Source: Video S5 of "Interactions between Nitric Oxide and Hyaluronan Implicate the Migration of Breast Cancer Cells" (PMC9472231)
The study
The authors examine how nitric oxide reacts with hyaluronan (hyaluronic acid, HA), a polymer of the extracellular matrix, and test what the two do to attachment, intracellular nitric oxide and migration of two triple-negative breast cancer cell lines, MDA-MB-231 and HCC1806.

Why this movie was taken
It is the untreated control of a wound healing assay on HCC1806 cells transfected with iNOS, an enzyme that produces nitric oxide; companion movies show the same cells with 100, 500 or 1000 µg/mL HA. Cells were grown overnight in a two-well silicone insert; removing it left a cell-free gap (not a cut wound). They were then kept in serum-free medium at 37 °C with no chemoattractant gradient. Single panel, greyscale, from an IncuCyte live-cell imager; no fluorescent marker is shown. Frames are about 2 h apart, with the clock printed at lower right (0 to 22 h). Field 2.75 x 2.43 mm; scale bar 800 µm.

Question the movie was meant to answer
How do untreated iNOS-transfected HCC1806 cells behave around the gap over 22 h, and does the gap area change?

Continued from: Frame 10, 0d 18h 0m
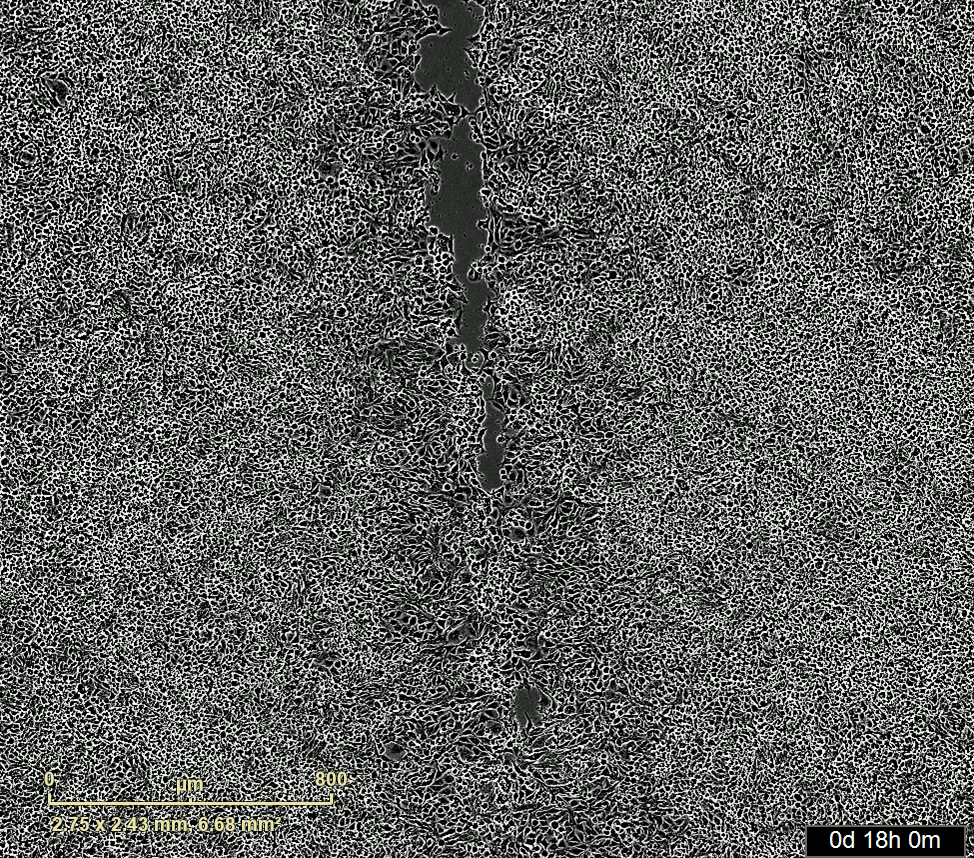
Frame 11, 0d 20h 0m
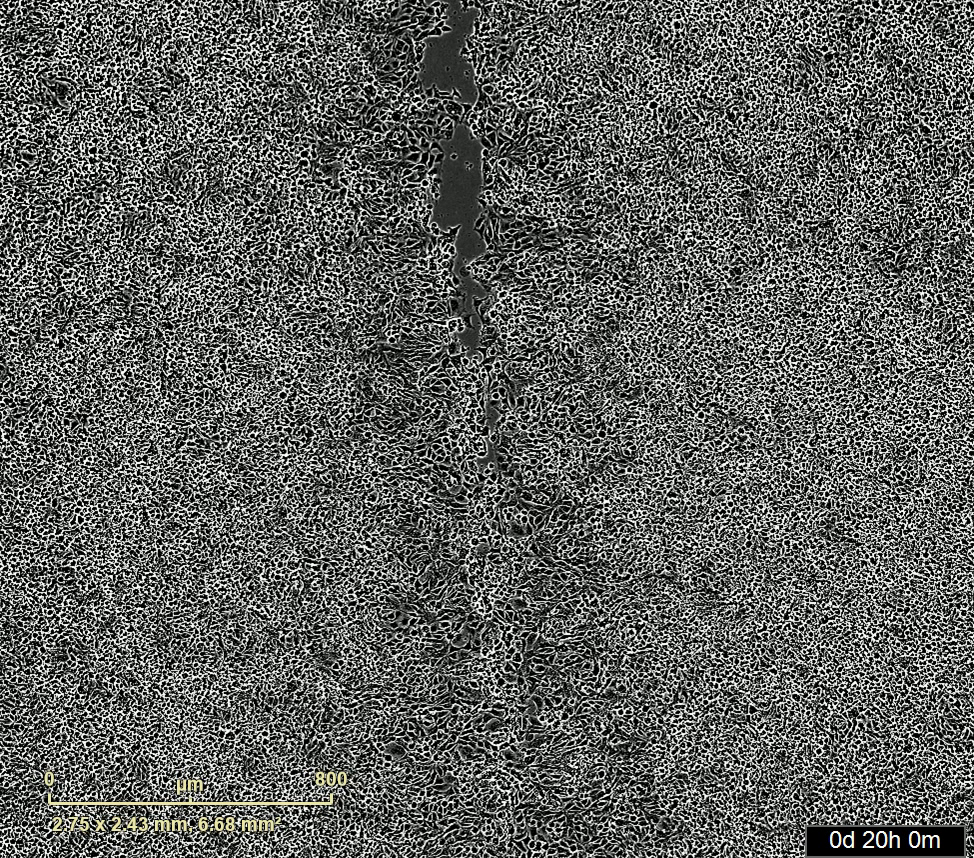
The sheets are now almost sealing the narrow parts of the gap, while the wider openings lag. Just above the first bridge, border cells closed most of a slit about 320 µm long and 55 µm wide, leaving bare slivers no more than about 30 µm across. This looks like sideways filling along much of its length as well as zippering from the ends, as expected when opposing cells are only a few cell widths apart. The last sizeable pocket below the bridge has also filled.

Above the contact that held at 18 h, border cells and a small cluster push into the opening, narrowing it to about 20 µm at one level and nearly dividing it. The topmost neck holds and thickens to roughly 50 µm, so that contact looks stable. The two widest openings mostly lose only about 10 to 30 µm in width, and the rounded cells there still do not spread. The exception is the upper end of the topmost opening, where the margins together gain about 35 to 65 µm as border groups advance. Elongated cells behind the borders point toward the gap, probably still under traction.

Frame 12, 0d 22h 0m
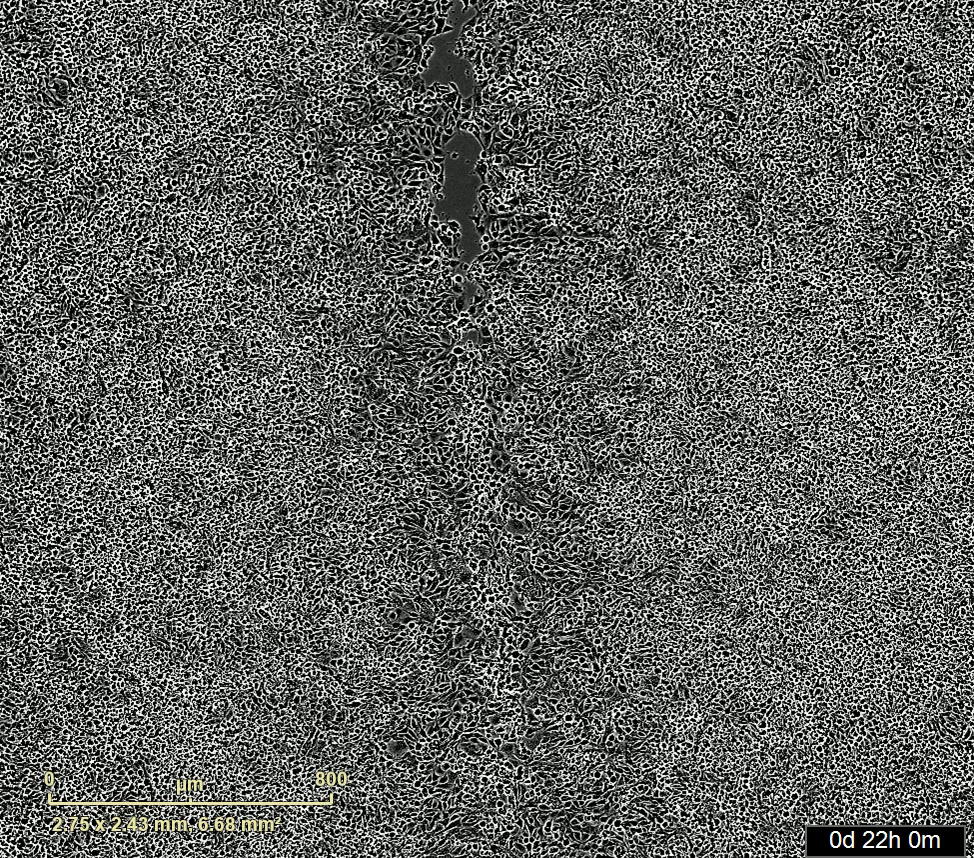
The two sheets have sealed most of the last narrow spaces, and closure now lags only where the gap is still several cells wide. Above the first bridge, the slivers left at 20 h have filled. Higher up, the nearly divided opening is now split: cells, some conspicuously round, bridge it, leaving two small patches roughly 40-50 µm wide, of which the lower could be a thinly spread cell. The round cells could be absorbed loose cells or cells rounding for division; two frames cannot say. The topmost neck thickens from about 55 to 90 µm, which supports stable contact. The opening above it loses about 30% of its bare area as its borders close from several sides, and a pointed group there leaves only about 20 µm at one level. The opening below it loses about 20%, mostly 5-30 µm in width.

Over 22 h, untreated iNOS-transfected cells clearly reduced the gap, covering about 93% of its area without serum or a gradient. Uneven collective advance, bridging and zippering account for most of it, though some division remains possible. This control alone cannot show what NO contributes.

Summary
Two sheets of HCC1806 cells close a cell-free gap by advancing collectively from their free edges. By 2 h the straight margins had become scalloped as small groups moved out. A finger appeared by 4 h, nearly bridged the gap by 6 h and touched the opposite sheet by 8 h. Cells consolidated that bridge by 10 h, then filled the gap from it, mainly downward by 12 h, where opposing cells were close, and upward by 16 h. New contacts divided the rest into pockets, and by 22 h only two larger openings and a few small patches remained where the gap had started wider. Cells behind the margins stretched toward the gap while the sheets stayed continuous, which suggests that front cells grip the substrate and pull followers through junctions. Relaxation of the crowded sheets and some division may have helped. Free rounded cells mostly stayed put and were reached by the sheets.

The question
The movie answers this clearly for this field. Untreated iNOS-transfected cells move into the gap together from both sides, unevenly, and the gap area falls strongly. The bare area shrinks from about 0.7 mm² at 0 h by about one quarter at 6 h, 60-65% at 12 h, nearly 80% at 16 h and about 93% at 22 h; closure is incomplete. It falls slowly at first, by about 0.02 mm² per hour over the first 2 h, and fastest between 6 and 12 h, at about 0.04 mm² per hour. The 0, 2, 6, 12, 16 and 22 h frames show this. The movie cannot separate migration from division, show replicate variation, or reveal what iNOS, NO or HA contributes; that needs untransfected cells, NO measurements and the HA movies.

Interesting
1. Cells lie elongated toward the gap well behind the margins, and some near the first bridge still do at 22 h, hours after contact. The alignment is weak on average but grows with time about 170-340 µm from the gap's midline, while cells 700-1000 µm away show little lasting change. Traction may pass deep into the sheet and relax slowly. The alignment is fairly certain, the force only a guess. Velocity mapping, traction microscopy and E-cadherin disruption would test it.

2. Rounded cells in the gap rarely spread in up to 22 h, while border cells advance over the same substrate. They may be dying, or need neighbours to attach; NO might also weaken adhesion. The failure to spread is clear, the cause unknown. A viability dye, replating and an iNOS inhibitor would separate these.

3. Flat, grey, apparently large cells dot the former seam at 22 h, though some could be tiny unfilled holes. They may be cells overspread by tension or polyploid cells. Confidence is low; nuclear and membrane labels with DNA-content measurement would tell.

